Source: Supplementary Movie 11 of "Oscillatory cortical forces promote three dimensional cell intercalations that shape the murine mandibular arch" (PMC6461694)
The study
The authors ask how the mandibular part of the first branchial arch, a core of mesenchyme covered by a single-layered epithelium, gets its shape in the mouse embryo. They combine live imaging, tissue mechanics and genetics.

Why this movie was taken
To measure tissue deformation in a live, intact embryo at about the 20 somite stage. No mutation or treatment is mentioned for it. It is one light sheet plane containing the proximodistal and rostrocaudal axes of the arch. The caption does not name the markers; the colours match the reporters used in the paper's light sheet imaging, H2B-GFP (nuclei, green) and mTmG (cell membranes, red). A white grid, 5 by 4 squares with numbered lines, was laid on the first frame; its nodes were then followed from frame to frame by matching local image patches. Single panel; the outer axes appear to be in pixels. The movie covers 150 min; the caption says 10 min intervals, but the file has 30 frames, nearer to 5 min each. No clock or scale bar; which end is distal is not labelled.

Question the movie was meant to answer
How, if at all, does the tissue deform over time along the two axes, and does this differ between regions of the arch?

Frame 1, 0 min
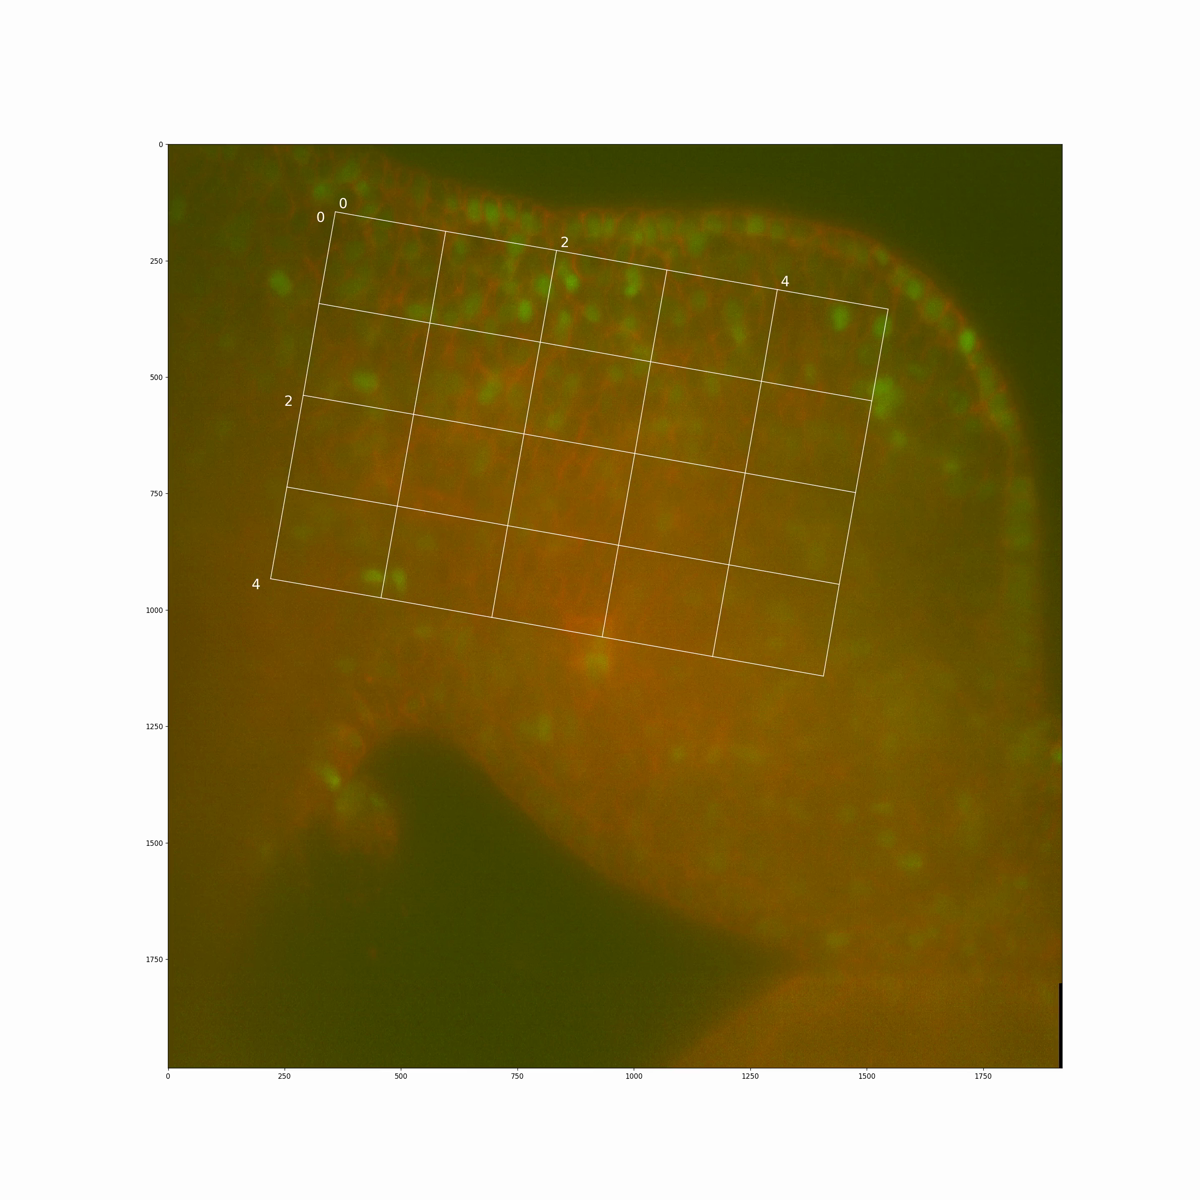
The mandibular arch is a bud of loosely packed mesenchyme, known from other work to be mostly neural crest with a mesodermal core [PMC10884240], wrapped in a single-layered epithelium. At about 20 somites it is growing out from the side of the head. Growth alone could enlarge it, but a particular shape needs something directional or regional: oriented divisions, cells exchanging neighbours so that the tissue narrows as it lengthens, local differences in proliferation, or constraint by the epithelium. The tracked grid will show how the tissue strains, though not by itself which of these is responsible.

Here the arch is intact and smoothly contoured. Presumed H2B-GFP nuclei line up in a single row along its outer margin, marking the epithelium, while nuclei beneath are scattered and separated by the presumed mTmG membranes of the mesenchyme. The free, rounded end is probably distal and the side continuous with the head proximal. The grid lies mainly over mesenchyme, and its equal cells, already about 1.2 times longer proximodistally than rostrocaudally, are the undeformed reference, so they say nothing yet about strain. Nuclei and membranes are crisp near the outer margin but blur toward the deeper core, probably from light scatter, so node tracking there deserves less trust.

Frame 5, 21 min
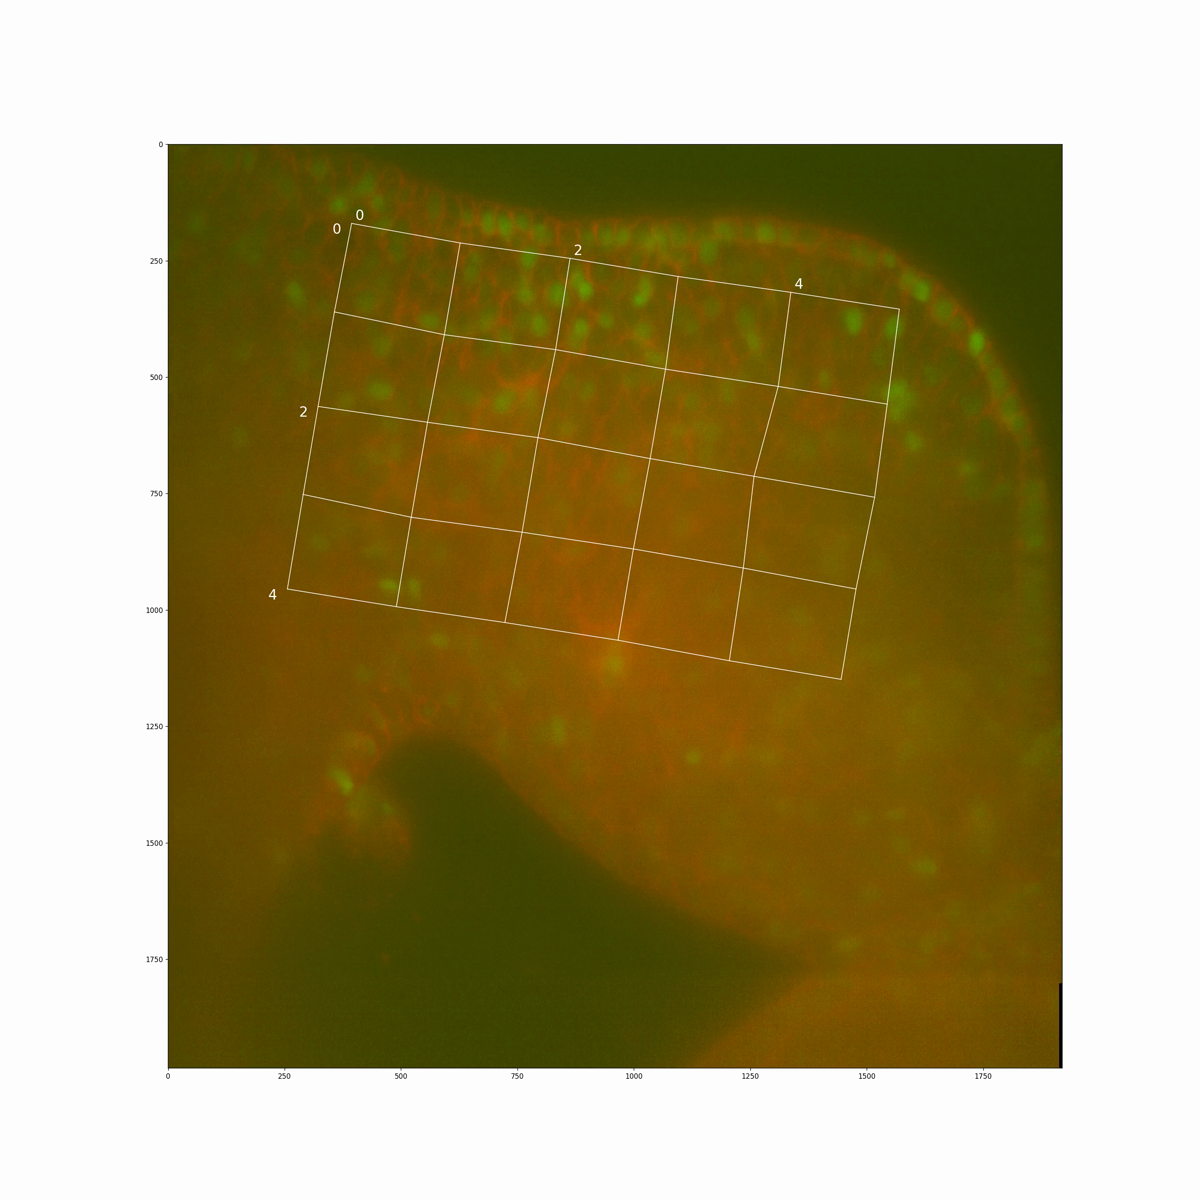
Over these 21 minutes most of the arch moves as one body in the presumed distal direction, but its distal epithelium already lags. Distal epithelial nuclei advance roughly 60% as far as most of the mesenchymal nuclei beneath them, whereas proximal epithelial nuclei keep up, so the epithelium between them shortens by about 2%. The proximal part also sinks a little toward the core, a tilt of about half a degree, too little to explain that lag. A nucleus lining the cleft, outside the grid, travels nearly as far as the arch, so much of the shared motion is probably drift or settling of the embryo; growth at the arch base could add to it.

The subepithelial proximodistal side shortens by just over 1% and the central columns narrow rostrocaudally by just under 1%, while the two end columns change by about 0.5%. These are the first hints of strain, close to tracking error.

Recognisable mesenchymal nuclei, including a close pair deep in the proximal part, keep their spacing, so I see no neighbour exchange here. Slow remodelling could still be too small to detect. One node in the blurred distal interior lags its neighbours from about 10 min, bending the grid; this is probably a matching error rather than local shear.

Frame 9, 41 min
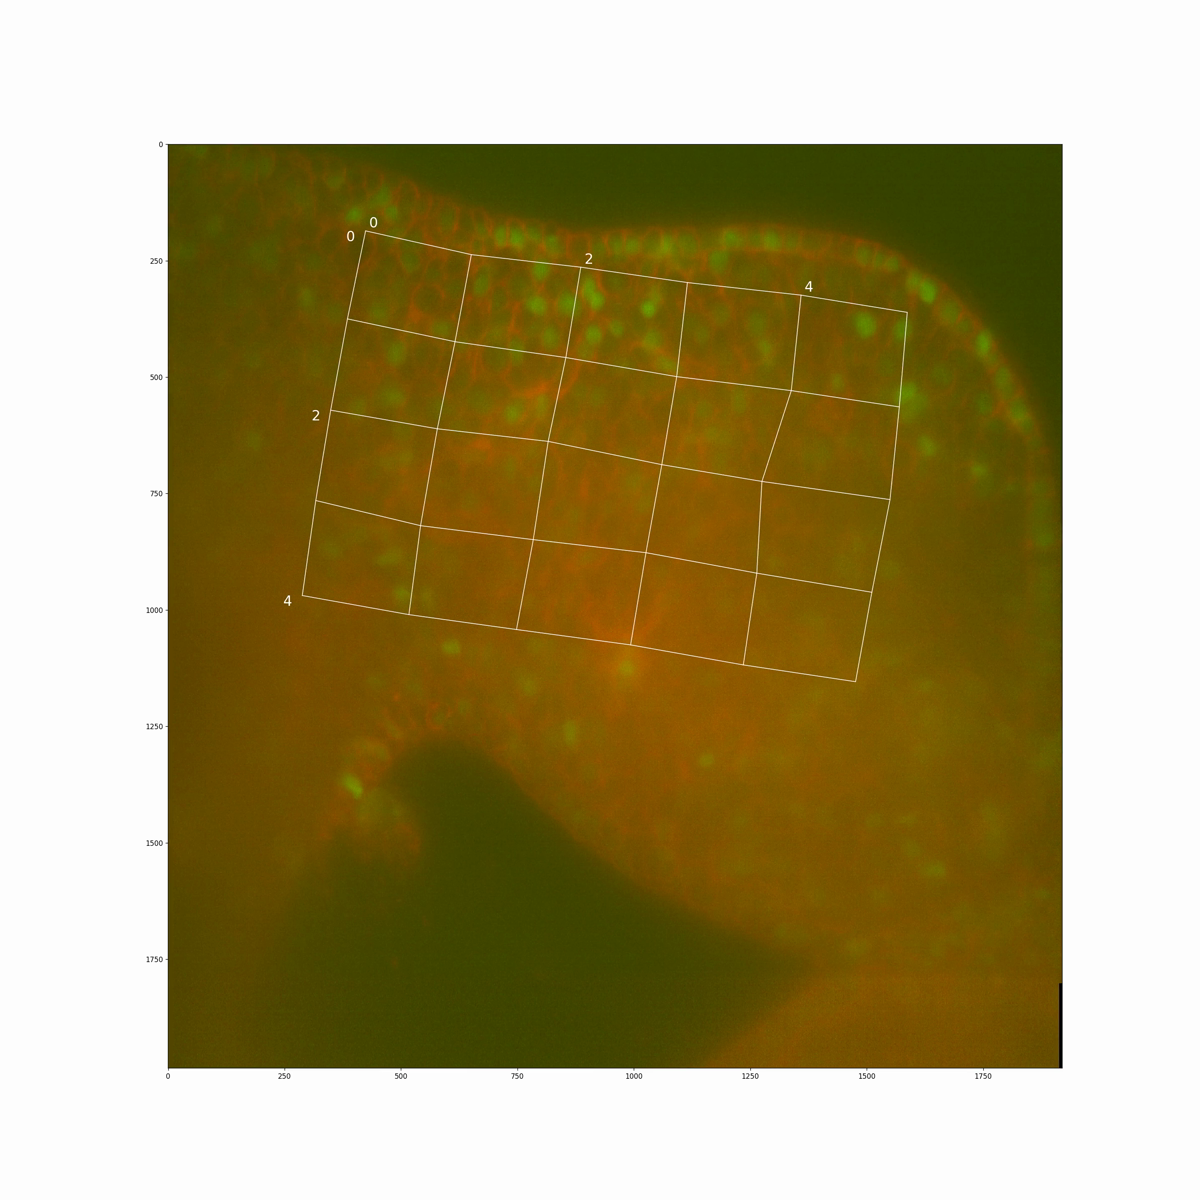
The arch is still carried distally mostly as a body, about a fifth more slowly than before, and a weak regional strain is building. The proximal part again sinks slightly more than the distal part, continuing the slow tilt. The grid's two rostrocaudal sides change by less than 0.5%, but its central columns narrow by another 0.5–0.9%, to about 1.5% in total. The proximodistal side beneath the epithelium shortens by about another 1%, while two interior lines lengthen by about 0.5%. Each step is small, but each continues in the same direction.

Superficial distal mesenchyme advances less than deeper mesenchyme, and distal epithelial nuclei advance only about half as far as the mesenchymal nuclei beneath them. That supports slight shear near the distal surface, or an epithelium that holds back while the mesenchyme moves.

The bright mesenchymal nuclei, including the dimming deep proximal pair, broadly keep their arrangement, so I still see no neighbour exchange. Subepithelial membranes sharpen, a curved outline becomes clearer and a large, dim nucleus appears in the superficial proximal mesenchyme, so cells are shifting through the optical plane; this could mimic small strains. The outlying distal node falls further behind with no matching break in the tissue, strengthening the case for mistracking.

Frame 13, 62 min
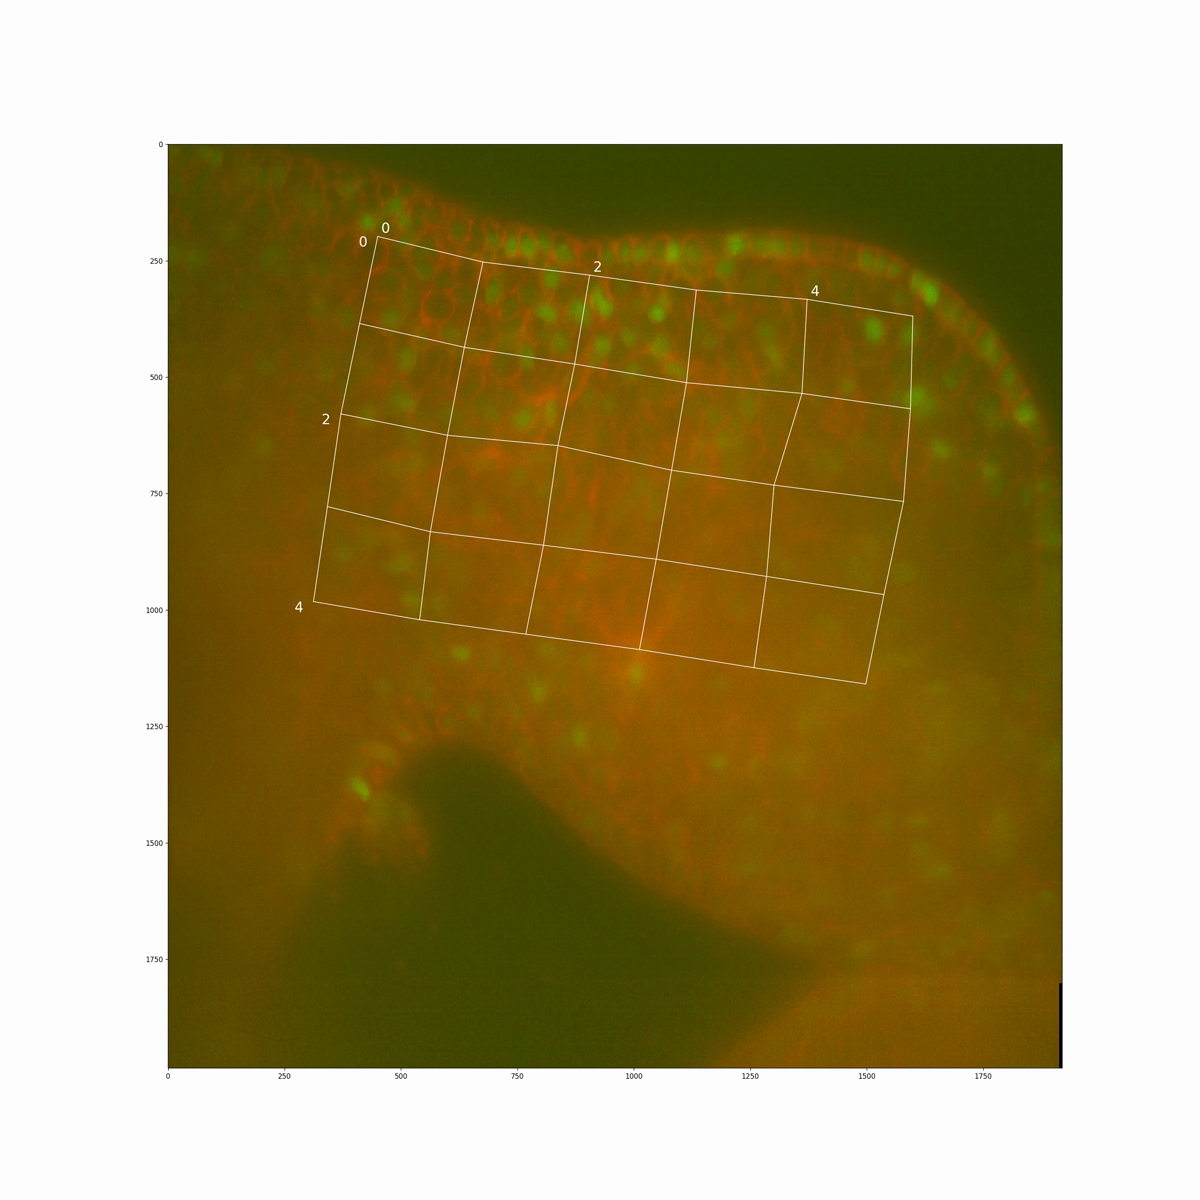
The arch is still carried distally mostly as a body and continues to slow, while the distal epithelium lags more strongly. Presumed H2B-GFP nuclei there advance only about a third as far as mesenchymal nuclei deeper beneath them, and the distal subepithelial grid nodes advance about half as far as the nodes below. The tilt adds only about 0.2°, so it explains little of this. Shear between the layers, or resistance from the epithelium, fits better, though movement through the optical plane could mimic both.

Because superficial proximal mesenchyme keeps advancing, the proximodistal side beneath the epithelium shortens by about another 1%, and the epithelial row itself by about 2%. The deep side and both rostrocaudal sides change by less than about 0.3%. The central columns narrow by another 0.7–0.8% as the superficial tissue over the middle sinks slightly more than either end, and the grid's middle line lengthens by about 0.6%. That hints at local compression near the surface with weak narrowing of the middle, not elongation of the whole arch.

Mesenchyme proximal to the grid travels about as far as that within it, and a nucleus lining the cleft also shifts, so the shared motion probably originates outside the tracked tissue, most simply as drift. The mesenchymal nuclei that stay in view keep their neighbours, and the outlying node stops falling behind.

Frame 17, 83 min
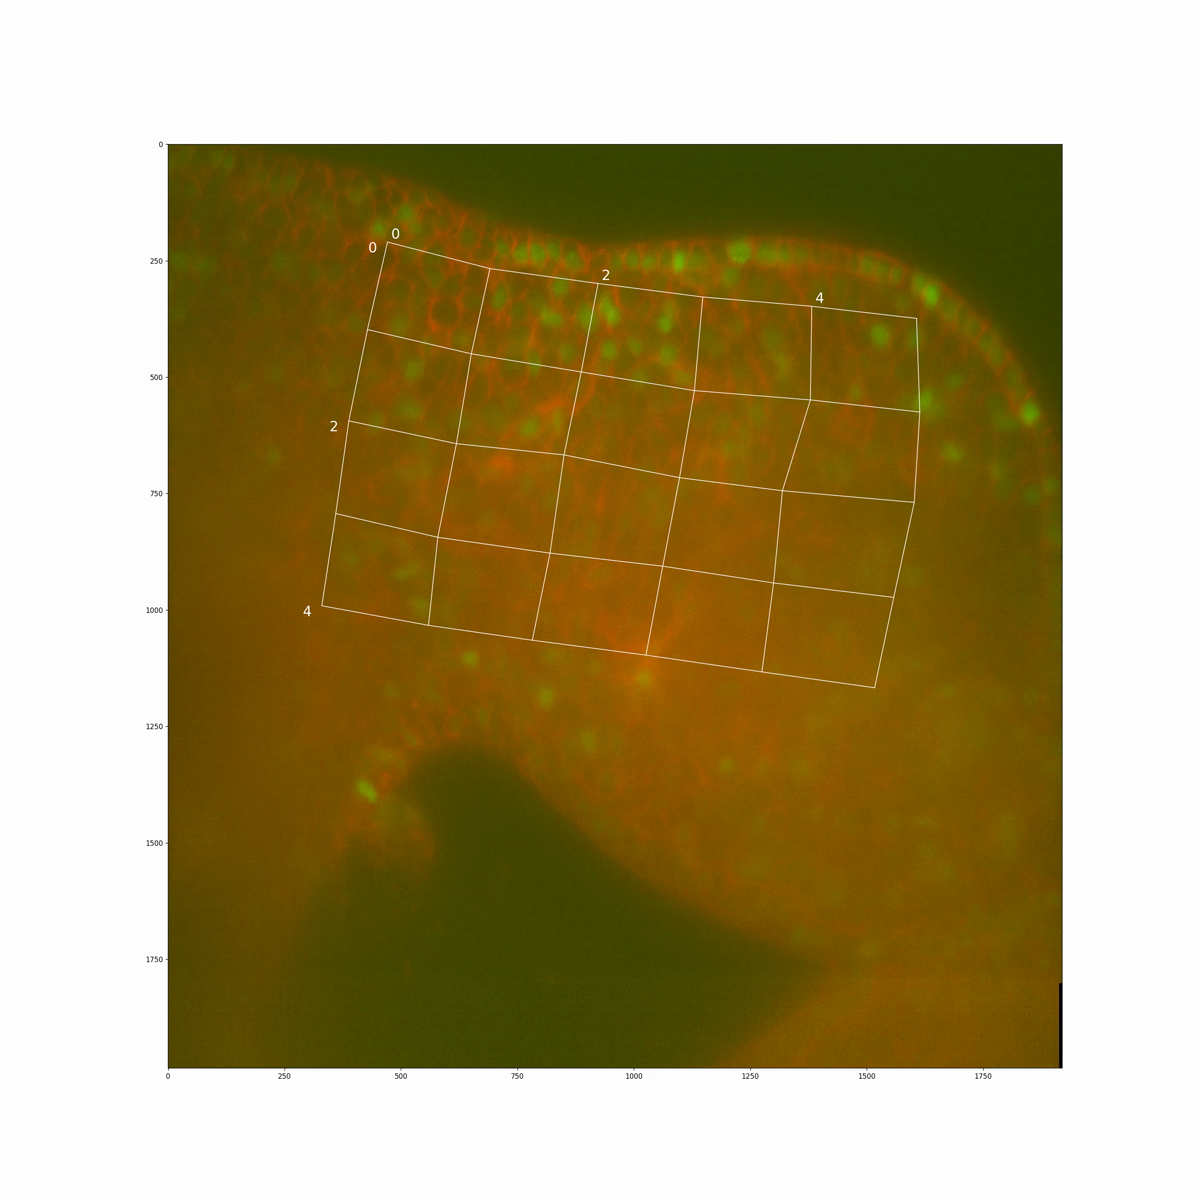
The arch keeps moving distally as one body, ever more slowly, while compression continues in a thin layer at its surface. The subepithelial side of the grid shortens by roughly another 1% and the epithelial row by about 2%. The row of mesenchyme one square deeper, the deep side and both rostrocaudal sides change by about 0.4% or less. The superficial tissue over the middle sinks toward the core more than the distal corner, and the central columns narrow by a further 0.3–0.5%, to about 2.6% in total, so the middle of the arch is slowly thinning.

Nuclei in the distal epithelium scarcely advance, while mesenchymal nuclei beneath them clearly do. The tilt changes by only about 0.2°, so it does not explain the lag. The subepithelial shortening is spread along the grid rather than concentrated at the distal corner, so it is unlikely to come from one mistracked node. Resistance from the epithelium is still only a guess.

One epithelial nucleus over the middle of the grid looks ring-like at 72 and 78 min, then larger and rounder. It may be entering mitosis, but I see no separating chromosomes; it has also been brightening steadily, and a shift into focus could do the same. The mesenchymal nuclei that stay in view keep their neighbours.

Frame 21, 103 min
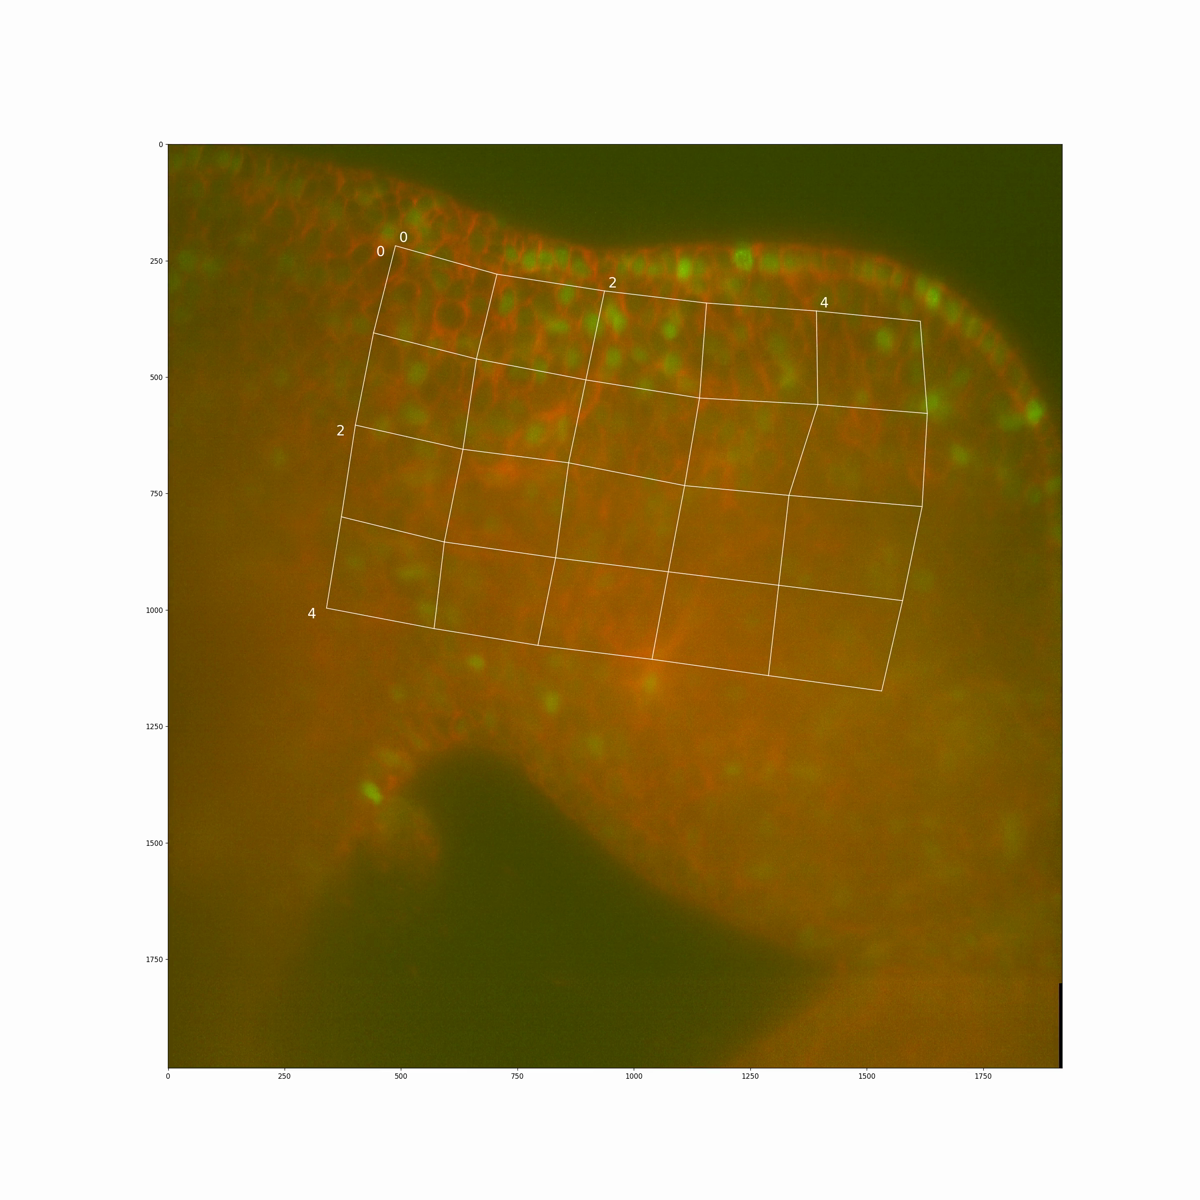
The arch keeps moving distally as one body, and its superficial middle part again sinks toward the core more than either end of the grid. Epithelial and mesenchymal nuclei there drop together, about twice as far as most distal nuclei, and the upper grid lines follow. The deep line sinks less, so the central columns narrow by a further 0.4–0.6%, to just over 3% in total, and the outer margin dips toward a shallow waist. The overall tilt hardly changes. Uneven growth, cells converging toward the middle, force from surrounding tissue or a curved surface crossing the optical plane could all produce it.

The subepithelial proximodistal side shortens by a little over 0.5% and the epithelial row by about 2%, while the interior and deep lines lengthen by about 0.2–0.6%. Both rostrocaudal sides stay within about 0.4%. The strain is therefore regional: the middle narrows, the surface shortens and the interior begins to lengthen slightly. Distal epithelial nuclei still advance half as far as the mesenchyme beneath them, or less. The mesenchymal nuclei that stay in view keep their neighbours.

The large, round epithelial nucleus stays undivided and its surrounding membrane sharpens. A focus shift now looks at least as likely as entry into mitosis.

